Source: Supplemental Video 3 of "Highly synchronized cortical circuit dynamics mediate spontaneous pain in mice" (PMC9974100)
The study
The authors model trigeminal neuralgia by placing Surgifoam against the trigeminal nerve root ("FLIT" surgery), which compresses it. They image neurons in the primary somatosensory cortex (S1) and test how their activity relates to pain-like behaviour.

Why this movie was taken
It is part of the basic description of S1 activity in this model. One FLIT mouse, same field of view in the upper lip-jaw region of S1, contralateral to the surgery. Six panels labelled Day 0 (pre-surgery baseline), 3, 7, 14, 21 and 28. Two-photon imaging through a cranial window with a ×20 objective; the mouse is awake, head-fixed and given no experimental stimulus. Green is the calcium sensor GCaMP6f, delivered by AAV under the CaMKII promoter (excitatory neurons) according to the text citing this movie; brighter means higher calcium. Recordings were made at 6-12 frames per second for about 15 min; the excerpt shown and its playback speed are not stated. No scale bar or clock.

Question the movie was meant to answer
What is the pattern of calcium activity across the imaged neurons on each day, and does it differ between days?

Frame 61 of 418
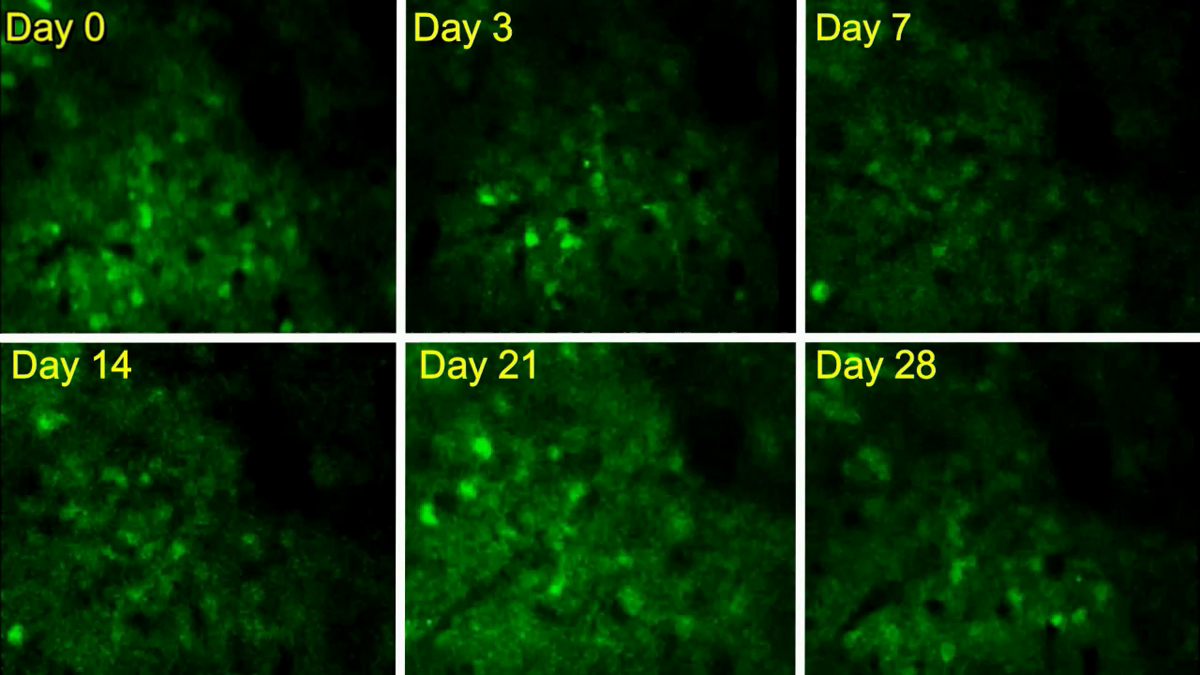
Excitatory neurons in the lip-jaw region of S1 are being followed in one awake mouse as it goes from intact to nerve-compressed. Trigeminal input normally crosses in the brainstem and reaches these cells through the thalamus, while local recurrent excitation and inhibitory interneurons keep their firing sparse. When a neuron fires, calcium enters through voltage-gated channels, binds GCaMP6f and brightens the soma; the signal rises quickly and decays over hundreds of milliseconds, so it is a smoothed report of spiking. With no stimulus given, the movie probes ongoing activity, and whether root compression changes how many cells fire, how often and how synchronously.

At this moment every day shows a mixed state: a few bright somata among many dim ones, set in a diffuse glow of neuropil, the mesh of dendrites and axons. On Day 21 a small group of somata stands out over a fairly bright neuropil; Day 3 has a similar bright cluster over darker tissue, and Day 7 is mostly dim. Day 0 is also bright, so the baseline cortex is not silent. The unlabelled gaps are probably vessels and non-expressing cells. Sensor expression, focal depth and display scaling also set resting brightness, so only changes over time can show which cells are firing.

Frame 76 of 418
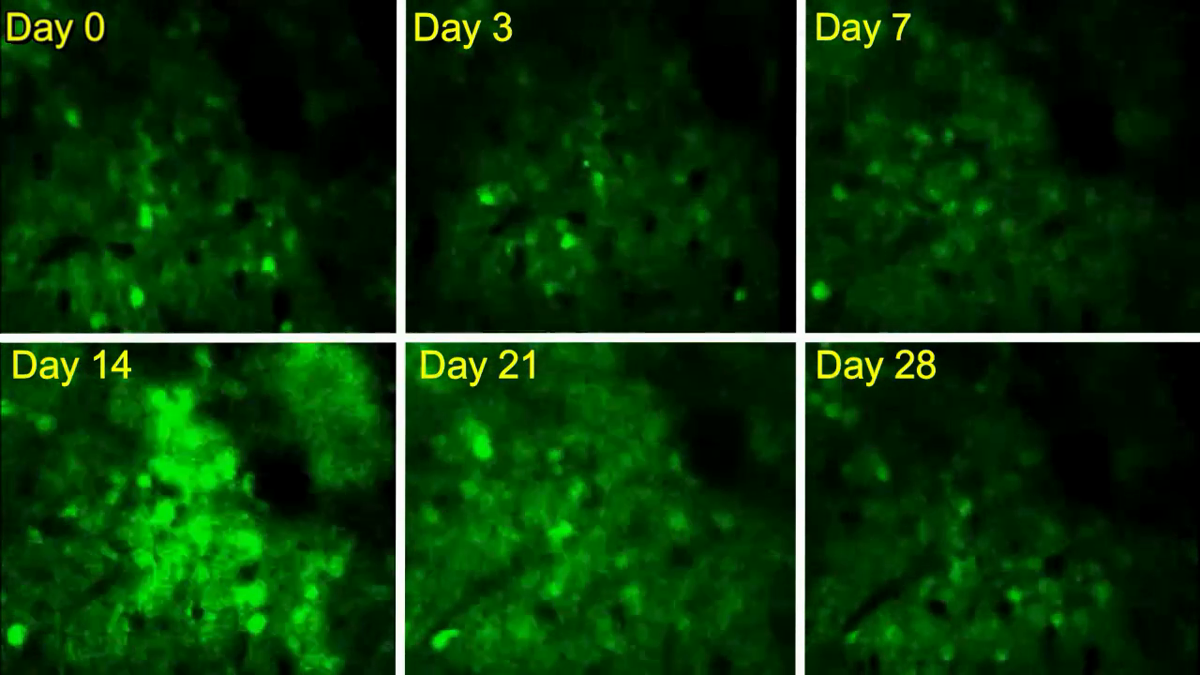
On Day 14 the excitatory network switches from scattered firing to a synchronous burst. First a few separate somata fire; then the neuropil brightens broadly, and soon after, dozens of crowded somata beside the large dark vessel light up together. Neuropil leading the somata suggests a shared wave of synaptic input or recurrent excitation, probably outrunning local inhibition, though out-of-focus cells also contribute. The burst is regional: cells on the side away from the vessel, including those active just before, stay dim or fade. A focus shift is unlikely, since the landmarks hold still. A movement or arousal surge could also recruit cells this way, and neither is shown.

The tissue across the vessel lights up too, so it expresses the sensor and was merely quiet, contrary to my suggestion that the dark areas were all vessels or non-expressing cells.

Other days keep to brief, local events: a pair of cells on Day 7, a small cluster on Day 28, two cells on Day 0. One burst does not yet establish a difference between days.

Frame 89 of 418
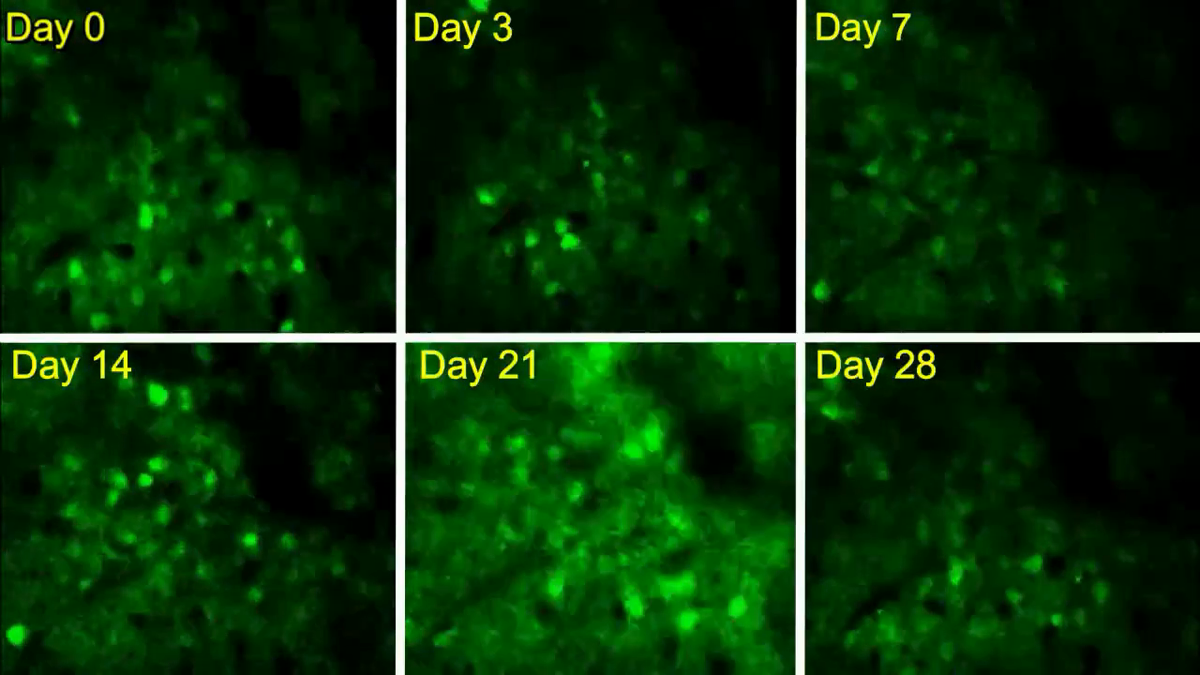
The Day 14 burst peaks and then ends by itself. At its height the calcium signal merges into one sheet beside the vessel, where display saturation hides individual cells. The neuropil glow then collapses, including across the vessel, leaving separate bright somata that dim more gradually. The shared input to dendrites and axons has therefore probably stopped, while somata still clear their larger calcium load through pumps and exchangers, or a few keep firing. Recruited inhibition, potassium currents and synaptic depression could all end such a burst; the movie cannot separate them. One soma far from the burst stays bright throughout, so it is either firing tonically or holds unusually high sensor levels.

Day 21 now starts its own event: neuropil and many somata brighten abruptly beside, below and across the large vessel, while the tissue farthest from the vessel has not yet changed. Large synchronous events are thus not unique to Day 14. Days 0, 3, 7 and 28 still show only scattered cells or small clusters, such as a few neighbours taking turns on Day 3.

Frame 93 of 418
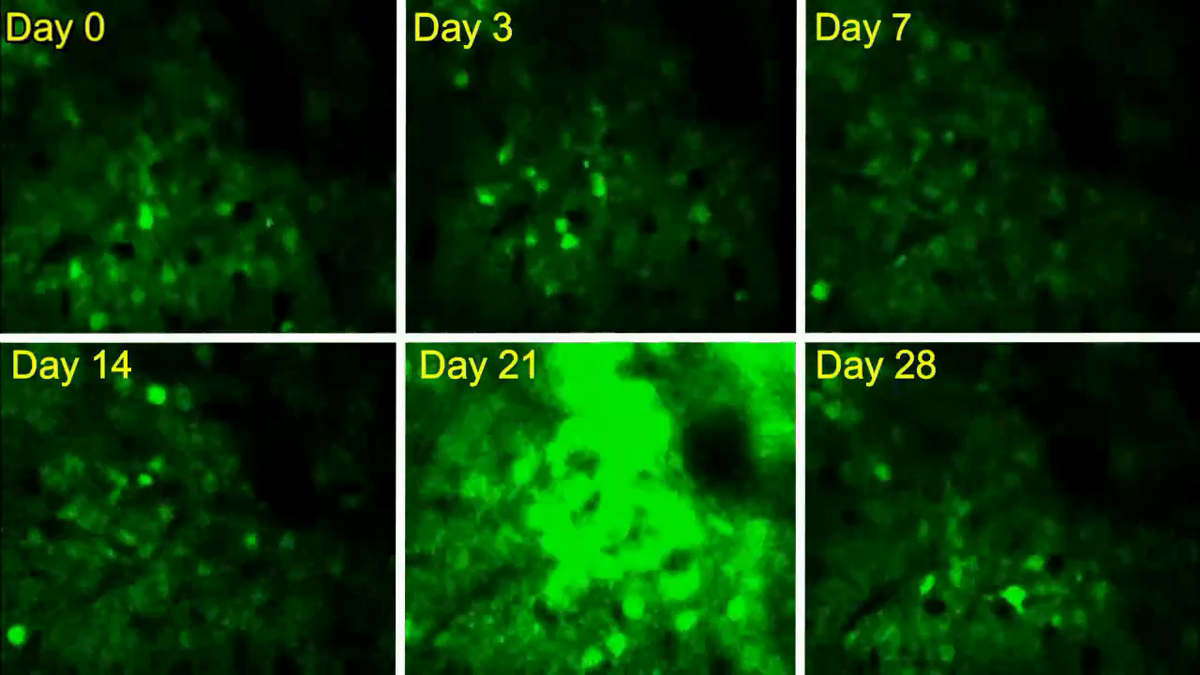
On Day 21 the event around the vessel becomes a dense, sustained burst. After the first brightening, a column of neurons and neuropil beside the large vessel jumps to display saturation and fills in further, and tissue across the vessel climbs with it. The far side of the field barely changes. Whatever starts the burst therefore acts first on the tissue around the vessel, through convergent thalamic drive or strong recurrent excitation there; denser sensor expression could exaggerate the contrast. The patch lies about where the Day 14 burst did, which suggests a recurring local assembly rather than random recruitment. Soma-sized and larger dark gaps within it are probably small vessels or cells without sensor, perhaps inhibitory interneurons.

Day 14 keeps quieting, leaving a few bright somata. On Day 28 one soma and some neighbours brighten, and on Day 3 several nearby cells fire together, but neither event spreads. Day 0 loses a few bright cells and Day 7 stays mostly dim.

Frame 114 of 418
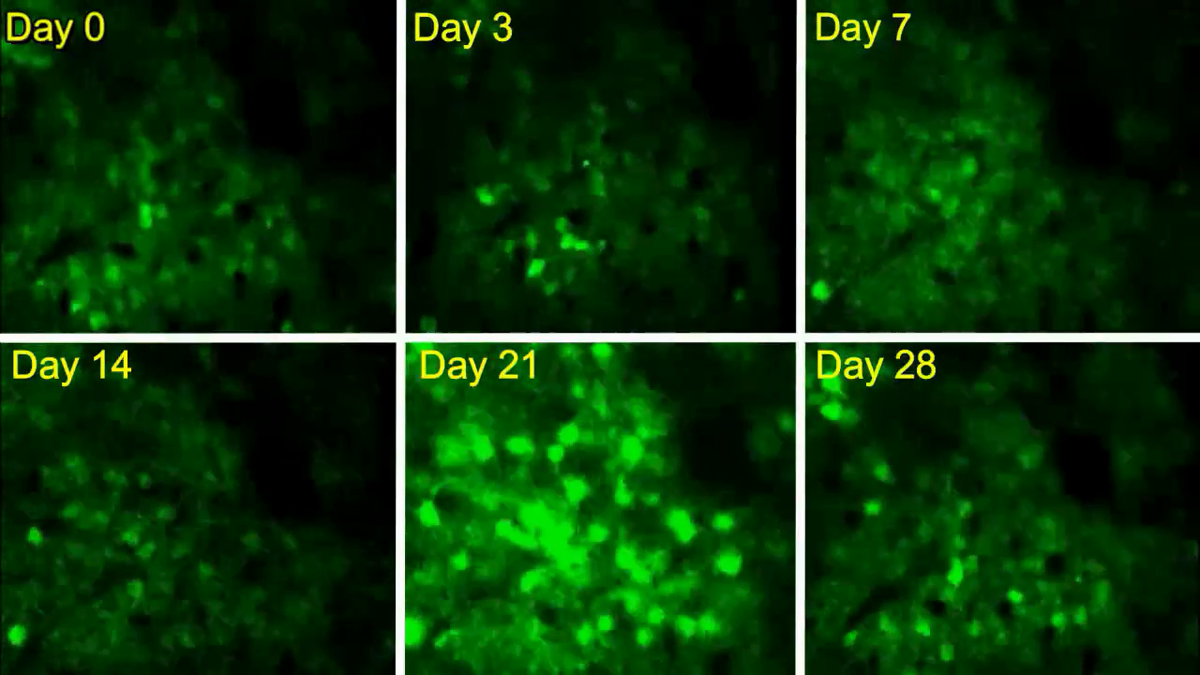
The Day 21 burst does not stay in the tissue around the vessel but moves through the network by recruiting neighbouring groups in turn. From the column beside the large vessel, saturating activity first extends around the vessel's edge, then abruptly into the far tissue that had stayed quiet. As that far side fills, tissue across and below the vessel is already fading, while the column itself stays saturated, so activity partly shifts and partly grows. Horizontal excitatory connections could carry it, with inhibition or synaptic fatigue shutting down some of the early groups; input arriving sequentially could look the same. Seizure-like activity or spreading depolarization is also possible, since no clock gives the speed.

The sheet then breaks up within a few frames into many separate bright somata as neuropil dims. The column, centre and far side end together although they were recruited at different times, which hints at a common stop signal.

Day 7 shows a mild, diffuse rise in neuropil and somata. Days 3 and 28 add small clusters, and Days 0 and 14 stay scattered.

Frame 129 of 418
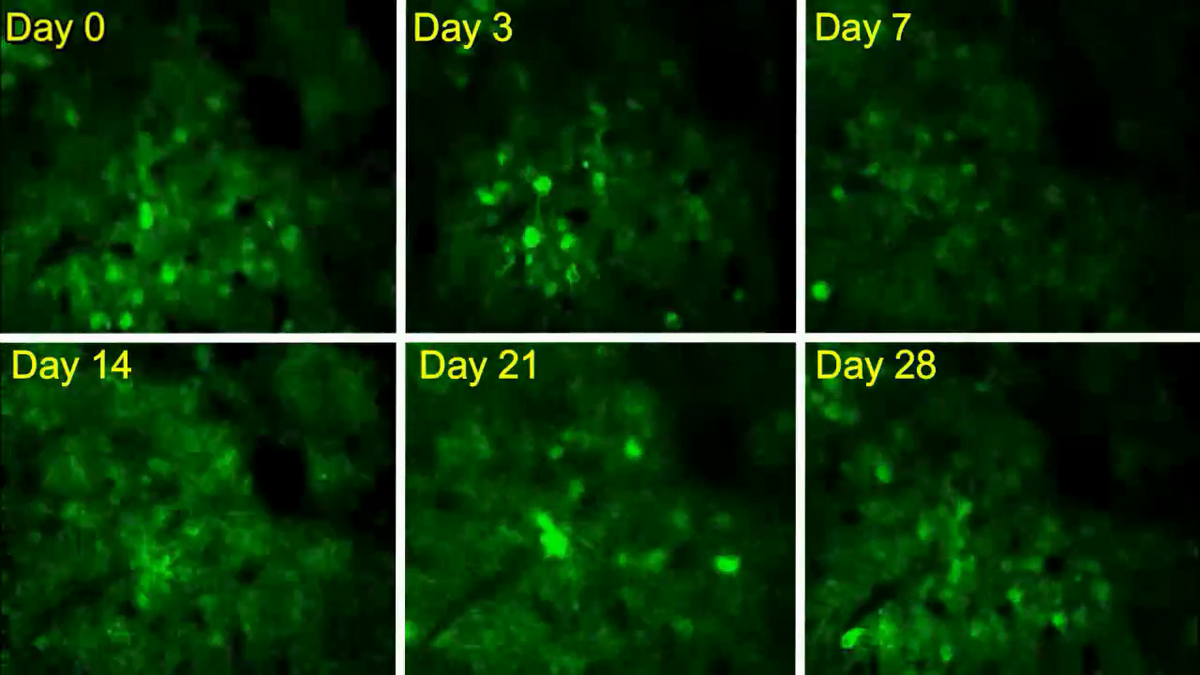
On Day 21 the network returns toward its resting state, and its neurons recover at different rates. The neuropil and most somata dim steadily with no new wave, but a compact central cluster stays saturated and a few isolated somata remain bright. Those cells probably took on more calcium, clear it more slowly or keep firing; display saturation can also make the cluster's decay look delayed.

On Day 14 a second broad event begins: neuropil brightens on both sides of the vessel, with a small tuft of bright neurites near the centre but few bright somata. That fits shared synaptic input that has not yet driven many cells to spike. Just before it, the always-bright soma at the field's edge vanishes at once and the fine pattern of the tissue changes. The brain has probably slipped briefly out of the focal plane, perhaps because the mouse moved, so movement or arousal could also have triggered this event. The loss does not show that the soma stopped firing.

Day 3's cluster flares, quiets, then lights up again with several somata and their processes, suggesting a locally coupled group. Day 7's diffuse rise faded almost at once. Day 0 shows a weak shared rise that reaches faintly across the vessel, and Day 28 brightens modestly.

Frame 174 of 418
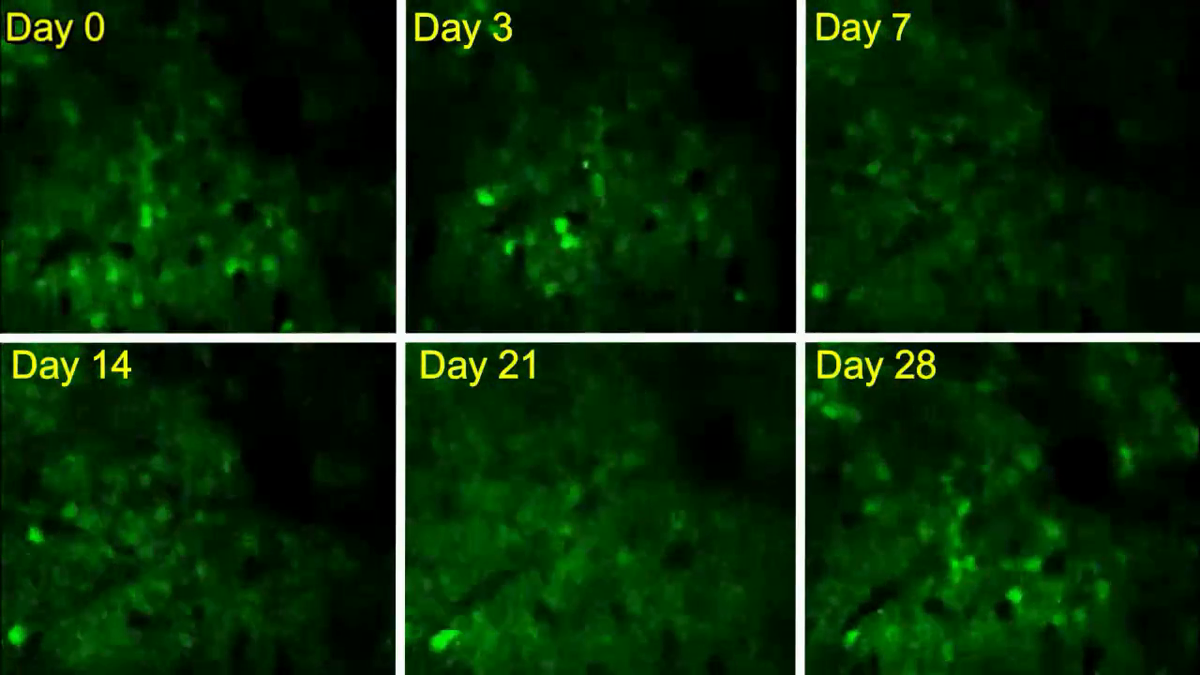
Neurons on Days 7 and 28 now also fire in broad bursts, so large synchronous events appear on every post-surgery day except Day 3. On Day 14, the neuropil glow is followed by dozens of bright somata, supporting synaptic input first and spiking second; most fade quickly. Day 7 then climbs from dim to display saturation beside the large vessel, with tissue across it joining and the far corner largely spared. It breaks into separate somata and returns to baseline. That patch overlaps those of Days 14 and 21, strengthening the case for a recurring assembly or shared input pathway.

Day 28's burst is weaker and leaves scattered active cells. Because the panels are separate recordings, their closeness in time means nothing.

Day 21's central cluster finally dims, while a soma at the edge lights up. Day 14's edge soma is back at its former brightness as soon as the usual plane returns and then hardly changes, so it probably holds unusually high sensor levels, as some neurons do after viral delivery in other studies (PMC4177405). Day 3 shows one faint broad neuropil rise besides its local cluster, and Day 0 stays local. That is consistent with hyperexcitability emerging after compression, though one mouse and a chosen excerpt cannot establish it.

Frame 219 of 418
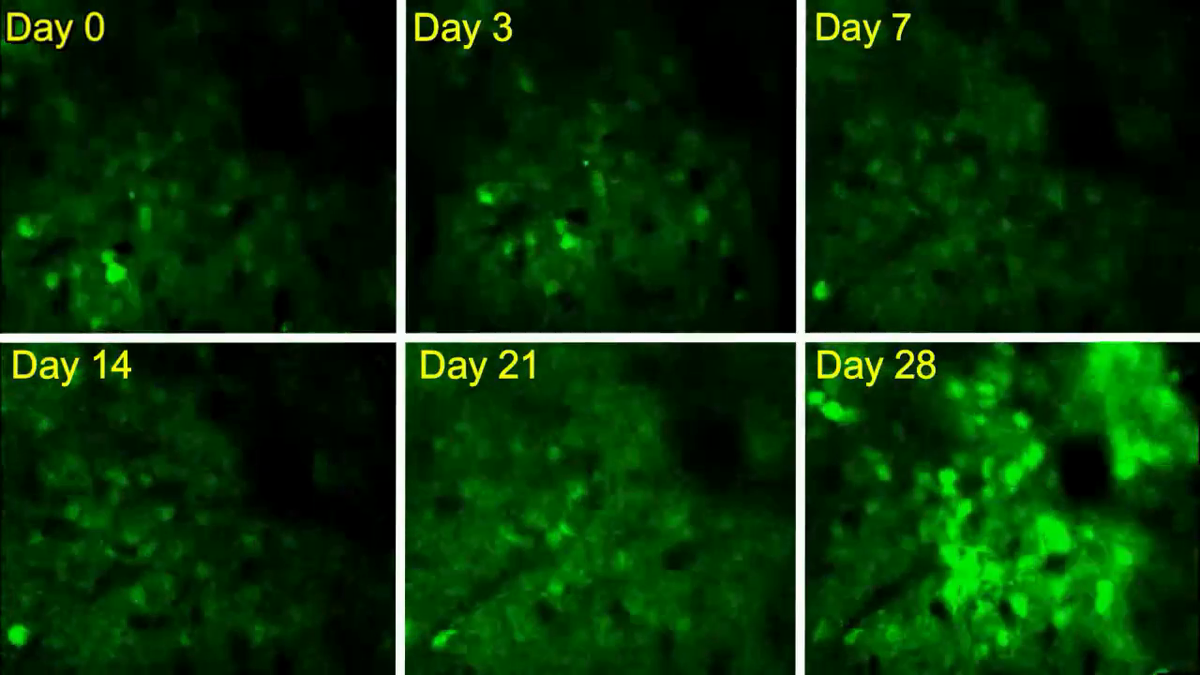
Day 28 neurons now start a burst rivalling those on Days 7, 14 and 21, so my description of Day 28 as weaker held only for its earlier event. A central column first flares together with the near-side neuropil, while tissue across the vessel does not respond, and the flare fades. Later, somata near the large vessel light up, and shortly afterward many neurons there, in the column and across the vessel reach high calcium. The failed first flare suggests that local firing must coincide with enough shared input, or weak enough inhibition, to ignite the network. Many somata remain distinct on the near side, so cell bodies themselves are recruited, and most tissue farther from the vessel is still quiet.

A similarly placed column on Day 0 also flares, with a modest wider rise that lasts about a frame and ignites nothing. Compression may therefore amplify a pre-existing circuit, though matching cells across days is uncertain. Day 0's abrupt thinning at the end, with different cells in view, is probably a brief slip of the focal plane. Day 3's cluster flares locally; Days 7 and 14 show only mild, brief rises, and Day 21 stays mostly quiet, so even post-surgery cortex bursts intermittently.

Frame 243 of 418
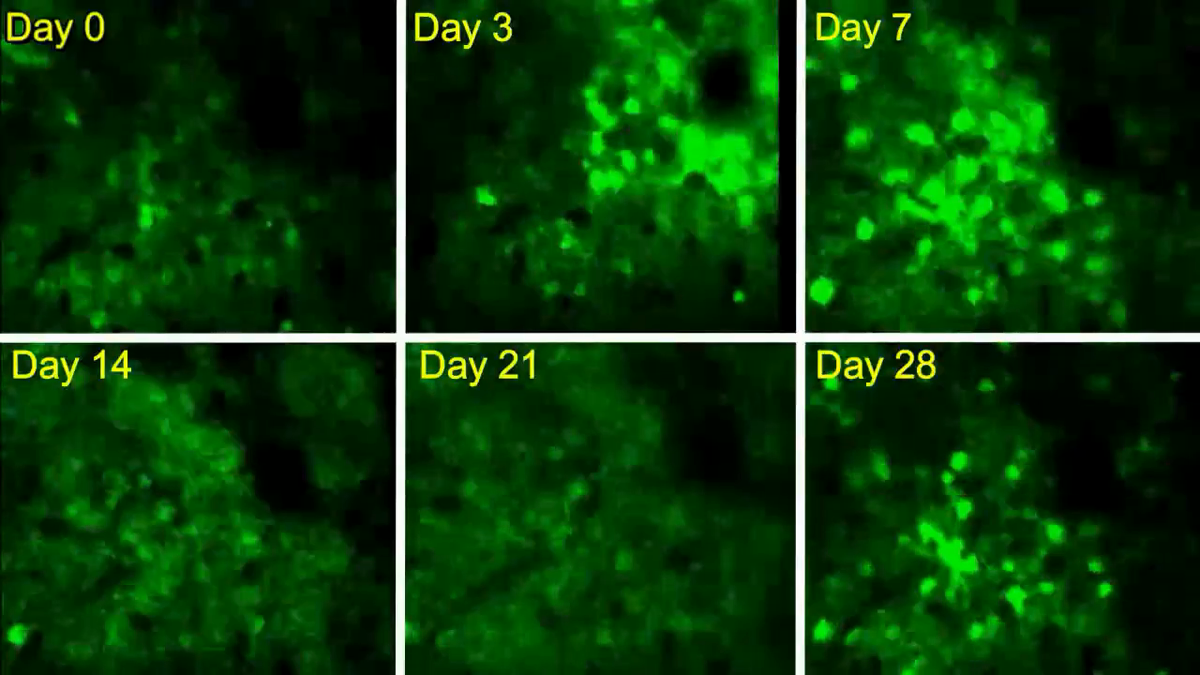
On Day 28 the burst travels through the network. Activity is first strong across and below the large vessel, then saturates the near side and pushes outward into tissue that had been quiet, as the tissue across and below the vessel goes dim. Day 21 followed a similar order, which suggests a preferred route set by horizontal excitatory connections or by input arriving in sequence. The sheet then collapses within a few frames into separate somata, with a central cluster lasting longest.

Day 3 neurons now fire their first large burst. A central column of somata ignites first; tissue across the vessel and a band below it follow, and the whole vessel side saturates while the previously active cluster farther away is barely recruited. Every post-surgery day has now shown such an event, so network excitability may already be raised by Day 3.

Day 7 bursts again but from a different place. Central neurons and neuropil, away from the vessel, ignite first and break partly into separate somata; they then fire again, and the burst extends to the vessel's edge while tissue across it stays dim. The starting site is thus not fixed even within one day. Day 14's neuropil is just brightening. Day 21 stays quiet and Day 0 local.

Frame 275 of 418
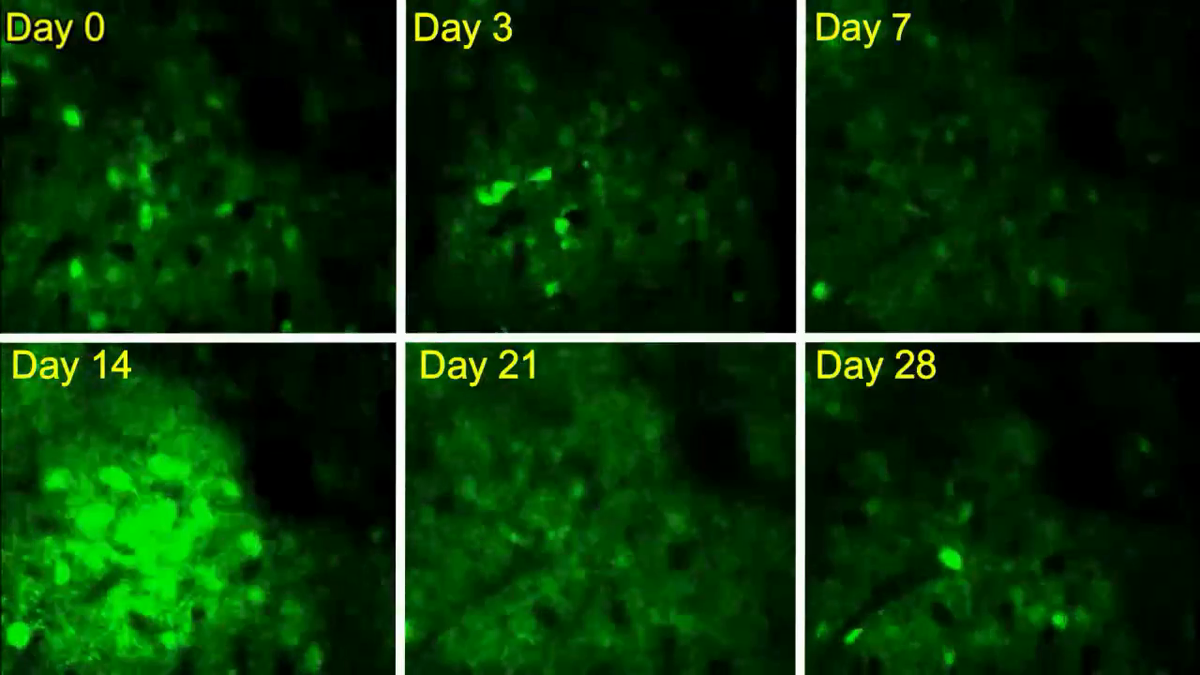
On Day 14 the network ignites from a different place. The broad neuropil rise seen last fades within a frame without mass somatic firing, so shared input alone is not sufficient. After a quiet spell, the vessel's edge brightens briefly and subsides; central neurons and neuropil then ignite abruptly, many large somata and fine neurites toward the field's edge join, and the core saturates. Tissue across the vessel stays dim so far. Strong recurrent excitation in this central group, or input targeted to it, probably triggered the burst. It starts much as Day 7's latest burst did, so central tissue is a second recurring starting site beside the vessel edge.

Day 7's tissue across the vessel does light up, but only as the near side is breaking into separate somata, so activity there ran from centre to vessel and beyond before everything returned to baseline. Day 3's burst also collapses, and as the vessel side fades the farther cluster brightens and keeps firing locally, so it was recruited later or acts independently.

One central Day 28 soma outlasts its neighbours, probably through continued firing. Day 21 stays diffuse and quiet apart from brief local flickers, while a few Day 0 cells fire separately.

